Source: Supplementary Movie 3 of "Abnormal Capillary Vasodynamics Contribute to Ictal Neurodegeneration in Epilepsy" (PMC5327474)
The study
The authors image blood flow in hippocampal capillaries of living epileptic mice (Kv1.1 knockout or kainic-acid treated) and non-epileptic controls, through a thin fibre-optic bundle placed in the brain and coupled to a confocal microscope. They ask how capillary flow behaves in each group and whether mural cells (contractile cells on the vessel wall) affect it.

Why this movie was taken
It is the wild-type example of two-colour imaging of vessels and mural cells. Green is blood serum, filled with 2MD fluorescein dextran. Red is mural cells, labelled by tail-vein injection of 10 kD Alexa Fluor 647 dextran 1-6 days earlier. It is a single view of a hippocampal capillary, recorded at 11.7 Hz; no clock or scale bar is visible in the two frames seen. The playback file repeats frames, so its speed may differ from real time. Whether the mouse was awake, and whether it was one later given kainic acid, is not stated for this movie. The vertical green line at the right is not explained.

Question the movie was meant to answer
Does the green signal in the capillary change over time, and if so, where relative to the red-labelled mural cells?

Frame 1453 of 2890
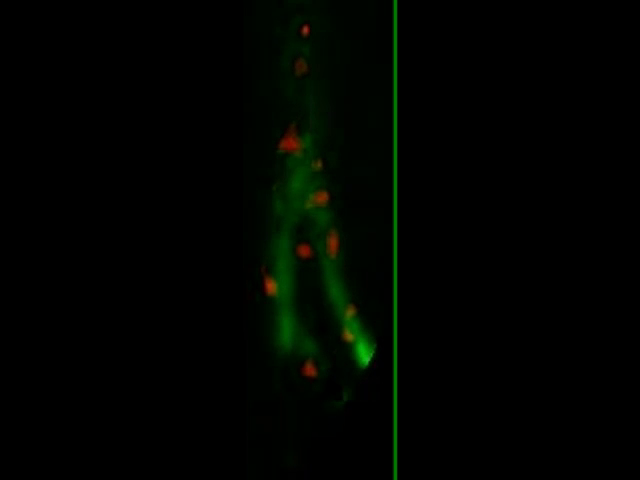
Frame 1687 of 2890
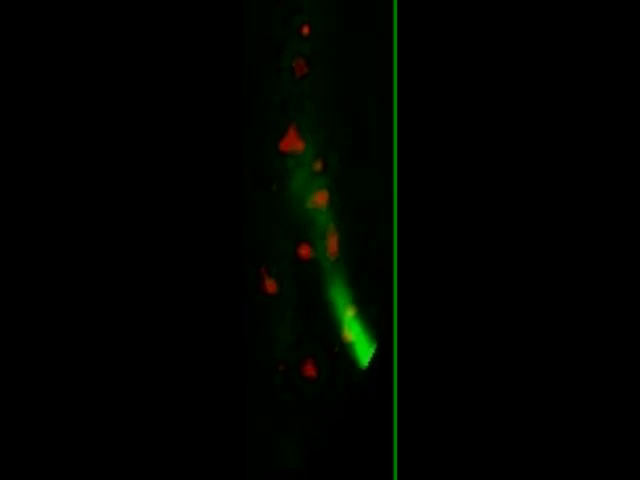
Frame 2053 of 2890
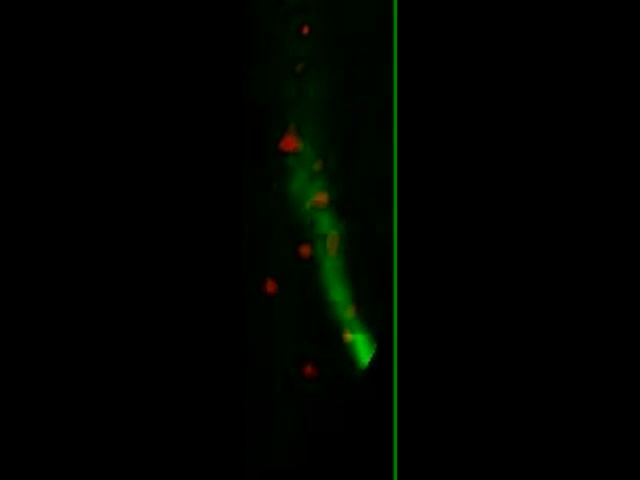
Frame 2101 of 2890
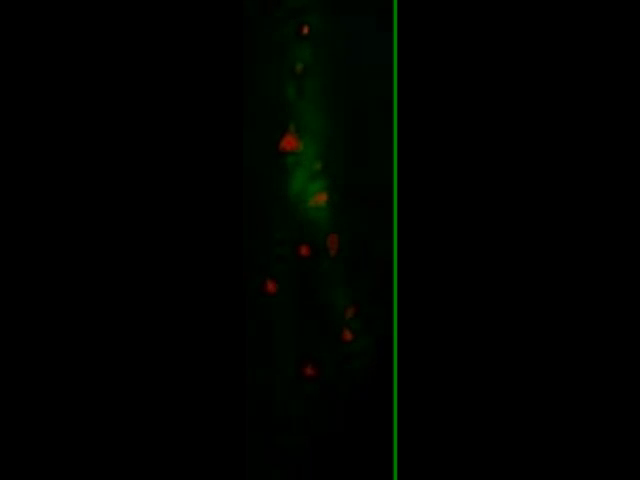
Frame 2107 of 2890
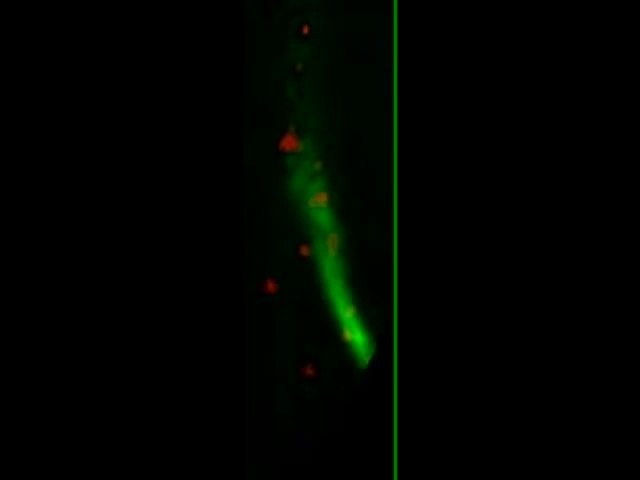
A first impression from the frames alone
The thin outlet is lost and does not recover when its parent reopens. The thin segment switches between full and empty for about 1400 frames. It is filled at 1402, keeps only broken remnants at 1453 and a faint tip spot at 1485, and shows no clear plasma afterwards, even when the parent refills to its tip at 2587-2887. The upper parent stops flickering and fades soon after the segment empties. One upstream blockage cannot explain both closures, because they end differently. By inference, the segment could hold packed red cells, be lastingly narrowed beside the junction cell, or have become a non-perfused side path. Focus may hide weak plasma late, when labels are dim, but labels were bright when the segment emptied.

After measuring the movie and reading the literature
A clogged side capillary stays dark after reflow
In one wild-type mouse hippocampal capillary, a thin side branch flickered with plasma for half the movie, stopped at the same moment as the capillary it joins, and stayed empty when that larger capillary filled again.

What cannot be tested comes first: the blocking object is unlabelled, no wall is visible where the thin segment closes, and frames were sampled every fifth, so cell plug and constriction cannot be separated. The case is one segment in one vessel.

The loss itself is real. Until about frame 1482 the thin segment carries plasma in some 83% of 297 samples; from 1486 it does so in 0 of 281, including 0 of 62 after the parent has refilled. A template of the open segment gives no late excess. Steady red-cell positions and right-branch width argue against drift or defocus, and Figure 4O-P shows the segment dark while the trunk is full and the junction cell bright.

The first reading needs one correction. The parent does not fade soon afterwards by a separate closure: both lose flicker between samples 1476 and 1486. The trunk below had been dark since about 726, so the thin segment was the only visible path left. The simplest account is that it blocked and left the upper parent a dead end, whose trapped plasma faded. Later the trunk cleared and the parent flowed; the thin segment stayed blocked. This order of cause is inferred. An upstream block added at 1481 is less simple but not excluded, because parent and trunk refill together.

What blocked it is open. Before each of the two trunk closures the upper parent goes nearly dark for one or two samples, the only dips below 15 in 297 samples, as if a cell passed down to lodge. No such gap precedes the thin loss. There, a dark gap sits mid-segment for about 25 frames beside the junction cell while plasma collects at the neck, which fits a held cell or a squeeze. The fade does not decide it: widths were inconclusive and time constants differ between places.

Lasting loss is not supported. Both trunk closures reversed, one after about 1,860 frames; the thin segment was watched for about 1,400, perhaps one to two minutes.

None of three other movies repeats the event; Movie 2 has a side branch going from empty to intermittently filled.

The source pictures the outcome in Figure 4I-R and names leukocyte blockages in the movie legend, but the passages read do not state the unequal recovery. Its Supplementary Figure 8D describes network clogging after constriction. Capillary stalls and their topology-dependent effect on neighbours are known. What remains is a single clear example of a branch and its parent stopping together and only one of them recovering.

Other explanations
1) Constriction by the junction cell (authors' reading), about 25%. For: gap lies beside it; no incoming dark gap at 1481. Against: its centroid does not move (weak test). Not excluded; it could also hold a cell.
2) Upstream block at 1481 plus a separate thin-segment plug, about 12%. For: upper parent and trunk refill in the same samples. Against: needs an extra event, and an upstream block alone should leave plasma trapped in the thin segment, which was nearly empty.
3) Shift of focus or tissue, about 8%. For: red labels fade late (junction 45 to 6). Against: red was bright at the loss; right branch kept its width and the trunk came back brighter on the same path; Figure 4O-P shows the segment dark with the trunk full and junction cell bright.
4) Open but carrying only red cells (plasma skimming), about 5%. Against: in 1-181 and 630-715 both paths carried plasma.
5) Lasting collapse or pruning, about 2%: the record is one or two minutes.
6) Bleaching or display scaling: rejected, other vessels are bright late.
7) Splice: no spatial jump at 1481 or 2581 and red traces are continuous; a time cut elsewhere is not excluded.

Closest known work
Nearest: PMC5327474 (source; passages, figure and supplement opened). Same event pictured, and Supp. Fig. 8D describes constriction-linked cell blockage of a network. Left as new: the simultaneous arrest of branch and parent, and the branch's non-recovery, each n = 1.
PMC8421069 (opened): simulations; one capillary occlusion lowers flow up- and downstream by topology, full cessation of neighbours is rare. Here a neighbour stopped, with its other visible branch already dark.
PMC5919759 (opened): natural cortical obstructions over 20 min seen as gaps in lumen fluorescence; 75-80% recanalise within 24 h, some are pruned. Much longer time scale.
PMC10495839 (opened): most cortical stalls last under 8 s; this one falls in the tail.
PMC12340613 (opened): single stalls; neighbours lose or gain flux; stalls can last minutes and repeat in the same capillaries.
PMC8962364 (opened): pericyte loss raises stalling through leukocyte-endothelial interaction.
PMC6750893, PMC11406265: seen in search only.

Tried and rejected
Drift; weak late signal; competition by the trunk alone (both fill together early); repeated frames (no near-identical sampled pairs, no period-6 pattern; every-5 sampling cannot give the true repeat rate).
WENT AGAINST MY READING: no dark gap enters from the parent at the thin loss, unlike both trunk closures. Parent width during its fade was inconclusive: 15-16 to 12-13 px then about 18 at one level, 19 to 17 to 20 at the other, so narrowing is not ruled out. Fade constants differ between places (87 file frames upper parent, 60 neck, 39-40 trunk tip, 12-20 right branch), so bleaching alone is not shown. Upper parent and trunk refill together. At both trunk closures the thin segment also emptied briefly, with recovery.
Flow direction could not be read from the kymograph.

